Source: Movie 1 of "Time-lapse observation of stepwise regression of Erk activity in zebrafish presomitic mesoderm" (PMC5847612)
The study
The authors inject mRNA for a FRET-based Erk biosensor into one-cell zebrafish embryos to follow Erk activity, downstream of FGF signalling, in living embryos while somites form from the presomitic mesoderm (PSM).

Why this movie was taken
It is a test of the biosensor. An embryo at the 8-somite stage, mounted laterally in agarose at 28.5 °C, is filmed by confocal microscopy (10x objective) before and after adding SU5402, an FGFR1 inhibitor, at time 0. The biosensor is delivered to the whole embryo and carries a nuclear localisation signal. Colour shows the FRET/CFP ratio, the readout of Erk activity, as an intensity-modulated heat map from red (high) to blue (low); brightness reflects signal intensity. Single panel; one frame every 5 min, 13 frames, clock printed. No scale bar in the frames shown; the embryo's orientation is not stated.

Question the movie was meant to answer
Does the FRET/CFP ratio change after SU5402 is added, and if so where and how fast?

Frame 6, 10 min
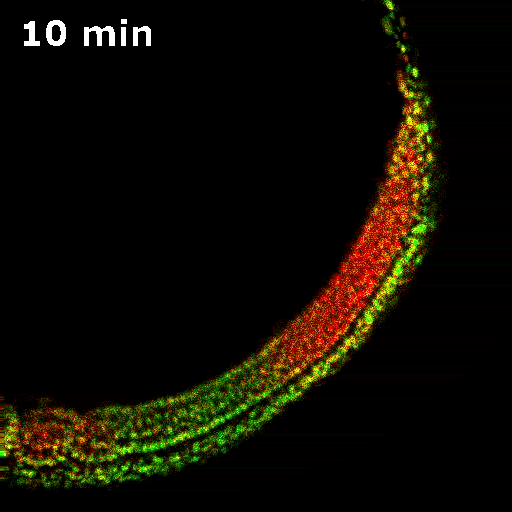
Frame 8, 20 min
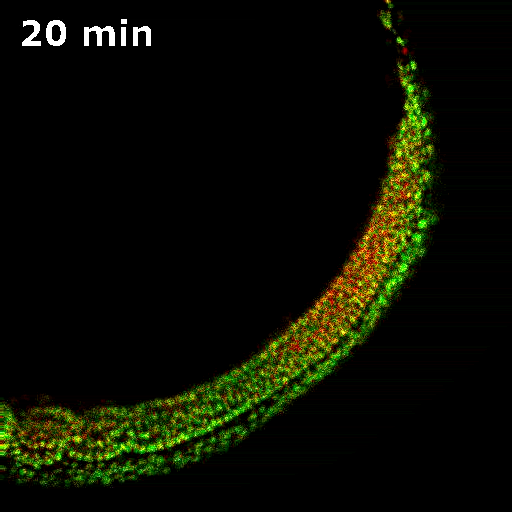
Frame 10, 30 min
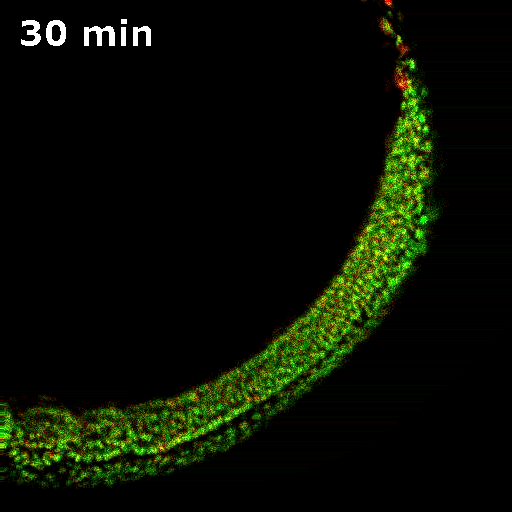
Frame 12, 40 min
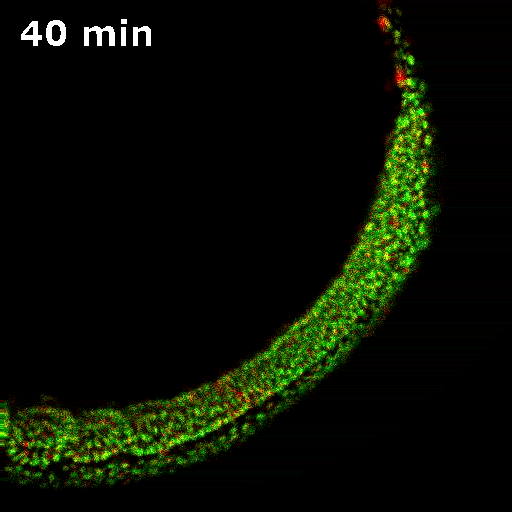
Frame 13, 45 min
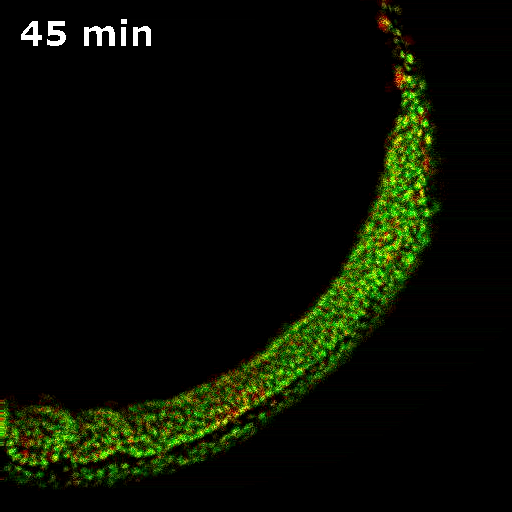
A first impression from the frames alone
A local Erk rise, or something mimicking it, builds in the anterior PSM while the posterior PSM is held low. Seen: this part of the anterior PSM reads low before and just after the drug. Scattered higher-ratio nuclei form a band by 35 min, strengthen at 40 min and concentrate along the cleft-facing edge at 45 min, with faint hints at 25-30 min. The band then reads above the posterior PSM, a small reversal of the starting pattern. Known: Erk signalling is restrained by pathway-induced negative feedback, whose loss can let Erk rebound through other receptors. The presumed somites also started with raised Erk, so cells here may be switching to the somite programme. Inference: rebound, early somite-type reactivation, or a different cell layer entering the focal plane are all possible. Three consecutive frames argue against single-frame noise but not against a focal change.

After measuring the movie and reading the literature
Erk-sensor band rises while drug silences neighbours
In one zebrafish embryo given an FGF-receptor blocker, the Erk sensor rises again after 35-45 minutes in a narrow band of not-yet-segmented tissue while the tissue behind it stays low; one of two untreated embryos shows similar brief local rises, so the drug may not be the cause.

The first reader's band is real, in the one SU5402 movie available. When the embryo is unrolled along its arc, one segment of the anterior presomitic mesoderm climbs from an index of 60 at 20 min to 85 at 45 min, and its red pixels go from 4 to 20%. Tissue just anterior stays at 65-68 and the posterior PSM settles at 58-60. The peak stands 5-7 SD above the spatial variation of the posterior PSM in all three late frames and is absent at 30 min. It crosses the PSM thickness, is strongest at the cleft by 45 min, and does not enter the layer across the cleft.

Simple artefacts do not explain it. Brightness and texture are steady, dim and bright pixels agree, and the nuclear pattern carries over between frames with at most a pixel of shift. Without a Z-stack, slow drift is not excluded. One correction: the segment was intermediate, not low, before the drug (87-89) and fell at 0 min, partly perhaps through a dip in the whole frame.

The cause is untested: no phospho-Erk stain, added MEK inhibitor or matched vehicle movie exists. The most useful comparison is untreated Movie 3, whose anterior PSM makes two isolated islands 35 min apart, 40-69 bins ahead of the border. The published kymograph shows both. If the drugged embryo's border had regressed at the control rate, its band would lie about 55 bins ahead. That match is weak: the range is wide, weaker peaks scatter further, and the second control embryo has only a diffuse rise.

The inhibitor and clock comparisons are one embryo each. The clock-deficient embryo has no clear island. The MEK-inhibited embryo has none by 45 min, but its drug was still acting and its most anterior tissue crept upward (66 to 78 in bins 60-100), which warns against reading every late rise as Erk.

I lean, at about 45%, to a rise the anterior PSM can make without drug and that SU5402 did not abolish. A drug-provoked rebound, about 25%, is the main rival; against it, the tissue that lost most Erk does not rebound.

The paper calls the anterior PSM unaffected (Fig 1d-e), but its measuring circle seems to lie mostly anterior to the band (my estimate). The follow-up study measured elsewhere and reports cycles in forming somites. I found no description of the band in print; the search covered open papers only, and later work recalled from memory was not opened. Filming SU5402 embryos for 90 min in Z-stacks, with vehicle, later MEK inhibitor and phospho-Erk staining, would decide.

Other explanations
1. Drug-provoked Erk rebound, about 25%. For: onset about 30-35 min, as the posterior PSM reaches its floor; the segment had just left the Erk border. Against: no rebound in bins 200-350, which lost most Erk; similar islands without drug in one control. Not excluded.
2. Early start of the somite Erk programme, about 10%. For: S0-SII normally have raised Erk. Against: band separated from the somites by tissue that does not rise; the somite region itself fell from 117 to 67. May overlap with the preferred reading.
3. Different cells entering focus, about 7%. Against: same nuclear pattern, brightness and texture. Slow Z drift not excluded without a stack; cells were not tracked singly.
4. Noise, bleaching, unmixing or display, about 5%. Against: rise equal at all brightness levels, confined to one AP segment, absent from the outer layer.
5. Erk-independent change of sensor ratio (other kinase, cell damage), about 8%. The MEK embryo is weak evidence only: bins 100-165 are flat at about 70-75 from 25 min, but bins 60-100 crept up (66 to 78; 1.3 to 7.6% red) and bins 20-60 too (71 to 79; 3.2 to 9.8% red) between 20 and 45 min, and the drug was still acting at 45 min. So diffuse anterior rises can occur under a MEK inhibitor, which counts against reading every late rise as Erk.

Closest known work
Nearest, opened: PMC5847612 (the source). Fig 2b plots the same kind of island in an untreated embryo without discussing it. Left as new: a band there that builds while SU5402 holds the posterior PSM low, in one embryo.
PMC6337290 (opened, selected passages): same group, transgenic Erk sensor. SU5402 or PD184352 for 60 min brings the tail bud to basal; its comparison region lies between hindbrain and first somite, so the anterior PSM was not measured. Reports 30-min cyclic Erk changes in S0-SII. Differs: somites, no drug, no PSM band.
PMC10102234 (opened, selected passages): clock and Erk gradient together time ripply expression in the anterior PSM; no Erk island in those passages.
PMC6361423 (opened, selected passages): model of the stepwise Erk shift, reusing these FRET data; no anterior re-rise in those passages.
PMC6980623 (abstract only): pErk rebound within two hours in FGFR-driven cancer cells under SHP2 inhibition; like rival 1, different system.
Leads from memory, not opened: later work on periodic clock-driven Erk inhibition in zebrafish (Simsek and colleagues), and Akiyama 2014. Either could already show anterior Erk pulses.

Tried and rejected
Focus change: made unlikely by steady texture, brightness and nuclear correlation. Dim-pixel noise: rejected, rise equal in all brightness classes. Tissue-wide late rise: rejected, outer layer and most neighbouring PSM flat or falling. Leftover of the posterior decline: rejected, it rises from a minimum of 60 at 20 min. Claim of a periodic, clock-dependent, MEK-dependent pulse: dropped, since it rests on one interval in one of two control embryos, one clock-deficient embryo and one MEK embryo whose drug was still acting. An earlier statement that control islands lie 46-61 bins from the border was too narrow; a check gives 40-69. First motion script crashed, redone. Single-cell tracking not attempted.

